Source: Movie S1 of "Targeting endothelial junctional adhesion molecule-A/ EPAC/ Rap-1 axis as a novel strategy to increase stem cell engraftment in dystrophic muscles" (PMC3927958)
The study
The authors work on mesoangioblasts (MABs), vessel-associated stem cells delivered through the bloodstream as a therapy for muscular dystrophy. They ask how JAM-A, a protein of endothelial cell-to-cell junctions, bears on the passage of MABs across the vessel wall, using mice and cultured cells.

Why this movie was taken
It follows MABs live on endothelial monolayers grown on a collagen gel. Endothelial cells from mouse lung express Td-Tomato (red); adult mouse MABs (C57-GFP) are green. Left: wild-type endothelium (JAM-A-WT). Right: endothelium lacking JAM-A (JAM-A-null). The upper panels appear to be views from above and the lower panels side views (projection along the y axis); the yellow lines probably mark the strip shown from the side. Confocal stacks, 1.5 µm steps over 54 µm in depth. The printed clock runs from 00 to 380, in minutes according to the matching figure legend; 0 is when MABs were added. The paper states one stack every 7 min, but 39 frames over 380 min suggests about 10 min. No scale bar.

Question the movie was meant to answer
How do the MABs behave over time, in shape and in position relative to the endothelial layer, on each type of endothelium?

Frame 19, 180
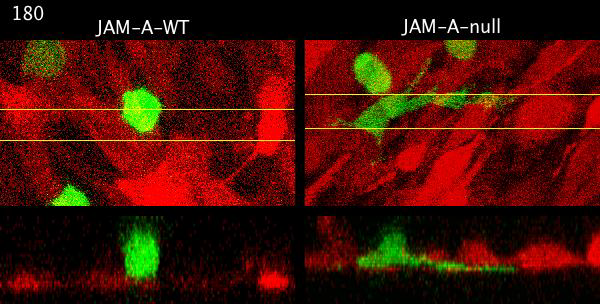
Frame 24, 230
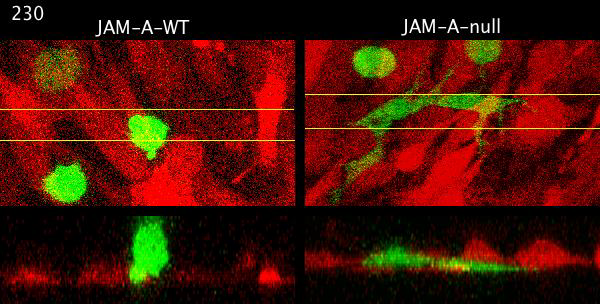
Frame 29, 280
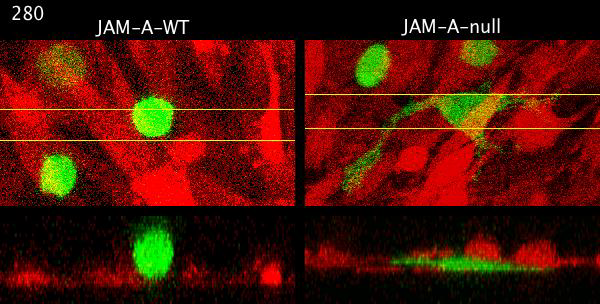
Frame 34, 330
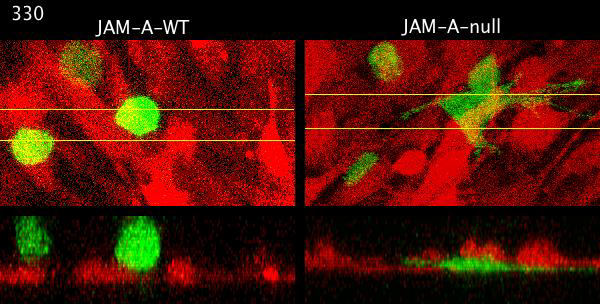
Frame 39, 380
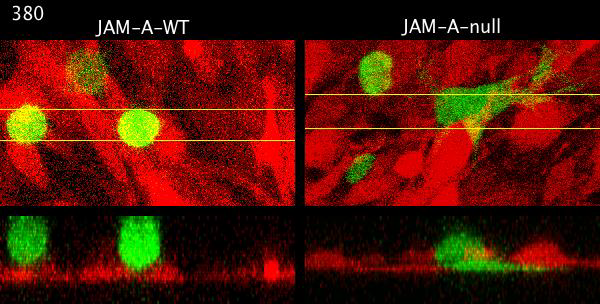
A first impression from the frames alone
A second mesoangioblast apparently converges on the first cell's entry area and starts to spread. Seen: a neighbour that was compact for over two hours turns pointed at 330 min, merges in outline with the low cell at 340, and becomes a dome over the Td-Tomato-poor patch, with fine processes by 350-380. The thin basal GFP layer persists beneath it. Known: neutrophils can reuse the same endothelial exit sites. Inference: the first cell may leave an opening, a softened junction or an attractant, or the patch may simply be a weak spot both cells find. Both cells carry GFP, so the first cell bulging back up is not excluded.

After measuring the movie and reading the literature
Second stem cell settles above the first
Late in the movie one of two round stem cells lands and flattens over a cell already beneath the JAM-A-null vessel-cell layer, but almost two cell widths from where that first cell went in; neither a cause nor a second crossing is shown.

What could not be tested comes first. There is one event, both cells are green, no nuclei or junctions are marked, and no orthogonal plane exists after 210 min. One test also failed: the dark seam between dome and basal layer appears equally during the first cell's own crossing, so it does not prove two cells.

The paper follows one mesoangioblast crossing at unstable JAM-A-null junctions and ends its figure at 290 min. From 330 min, one of two compact cells in the null panel joins it. This cell lay 5-30 pixels from the low cell in frames 22-33, turned pointed and merged in outline at frame 34, and formed a dome by frames 35-36. Projected GFP of the two separate objects, 481 units, matches the merged object, 477-508, while the basal layer keeps its brightness. Two cells is therefore much the best reading.

"Entry area" is not right. The first cell reached endothelial depth at x of about 91; the dome settles at 157, almost two cell diameters away, above where the first cell's body had since moved. The true entry itself has a red-poor area of 294 px at frame 33 and 705 px at frame 36, and nothing lands there. A bystander mesoangioblast, merged in outline with the first cell around its entry, stayed compact to the end.

The patch under the dome is not made by GFP hiding red. It is visible at frame 15, before GFP covered it, and grows from 287 px at frame 23 to 611 at frame 33, then 932 at frame 39. It is the largest of 8 red-poor patches just before landing, but was the smallest of 6 at frame 15, and others also change size. So the patch alone does not explain the choice.

Contact between mesoangioblasts is an equal or better rival: they touch repeatedly, and Movie S3 shows a strand between two. Yet the bystander also touched and did not spread. Chance contact is 26% even for random placement.

Crossing by the second cell is open: lower red persists under the dome's left edge and falls beneath its centre.

The source does not report the event. The nearest opened paper describes neutrophils promoting later neutrophils near the same endothelial cell; gaps used by cancer cells are also known. What is left is one mesoangioblast example, with location corrected and cause untested.

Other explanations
1. First cell bulging back up. For: both carry GFP, and the seam test failed its control. Against: the disc vanishes just as the dome appears, and GFP adds up. About 8%.
2. Reuse of the first cell's entry opening. For: the landing is over the first cell. Against: 65-70 px offset; a red-poor area at the true entry stays unused; a bystander MAB, merged in outline with the first cell around its entry, stayed compact to 380 min. About 7%.
3. MAB-MAB adhesion. For: MABs touch in frames 1-21, S3 strand, gap 5-6 px at frames 30-31. Against: the bystander touched the same cell and did not spread. About 35%.
4. Weak or opening patch. For: patch seen before landing, largest of 8 at frame 33. Against: 7 other patches unused, including one at the true entry; it was smallest of 6 at frame 15; other patches also change size (500, 295, 294, 705 px near the entry). About 25%.
5. Chance. A randomly placed disc touches the first cell 26% of the time, and this one began nearby. About 25%.
Projection overlap: contact in depth is not proven, as no orthogonal plane is given after 210 min.

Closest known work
- PMC10407253 (opened, passages), nearest: primary neutrophils promote later ones, and in many cases a second crosses near the same endothelial cell within 5 min. Same: a later cell near an earlier one. Differs: neutrophils, inflamed HUVEC, quantified, mechanism given.
- PMC6497229 (opened, passages): spontaneous endothelial gaps, which cancer cells may exploit. Same: a weak spot could be used. Differs: no successive cells in the passages read.
- PMC3182247 (opened, passages): mesenchymal stem cells crawl, spread and cross aortic endothelium. Differs: no succession in the passages read.
- PMC3927958, source (opened): crossing at unstable junctions, one cell.
- PMC8437435, PMC9827561, PMC6456621, PMC11294460 (openings only): preferred transmigration sites.
Left as new: a single mesoangioblast example of a second cell spreading over an earlier one, displaced from the entry site, without established crossing. No such mesoangioblast paper in 6 searches.

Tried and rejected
- Seam as proof of two cells: withdrawn; its control also gives dips during the first cell's crossing.
- First-cell rebound: disfavoured by disc loss and GFP sums, not excluded.
- GFP masking red: rejected.
- Drift or splice: frame 35 shifts 4 px and returns, too small to make a dome.
- Entry-site reuse: disfavoured by offset, unused entry patch and bystander.
- Patch as unique weak spot: not supported, 8 patches at frame 33.
- Second cell crossing: not established, lower red persists at one place and falls at another.
- WT control: segmentation unreliable; by eye WT MABs stay compact, so no low first cell exists there for comparison.
- A check failed on a missing module; rerun as a check.

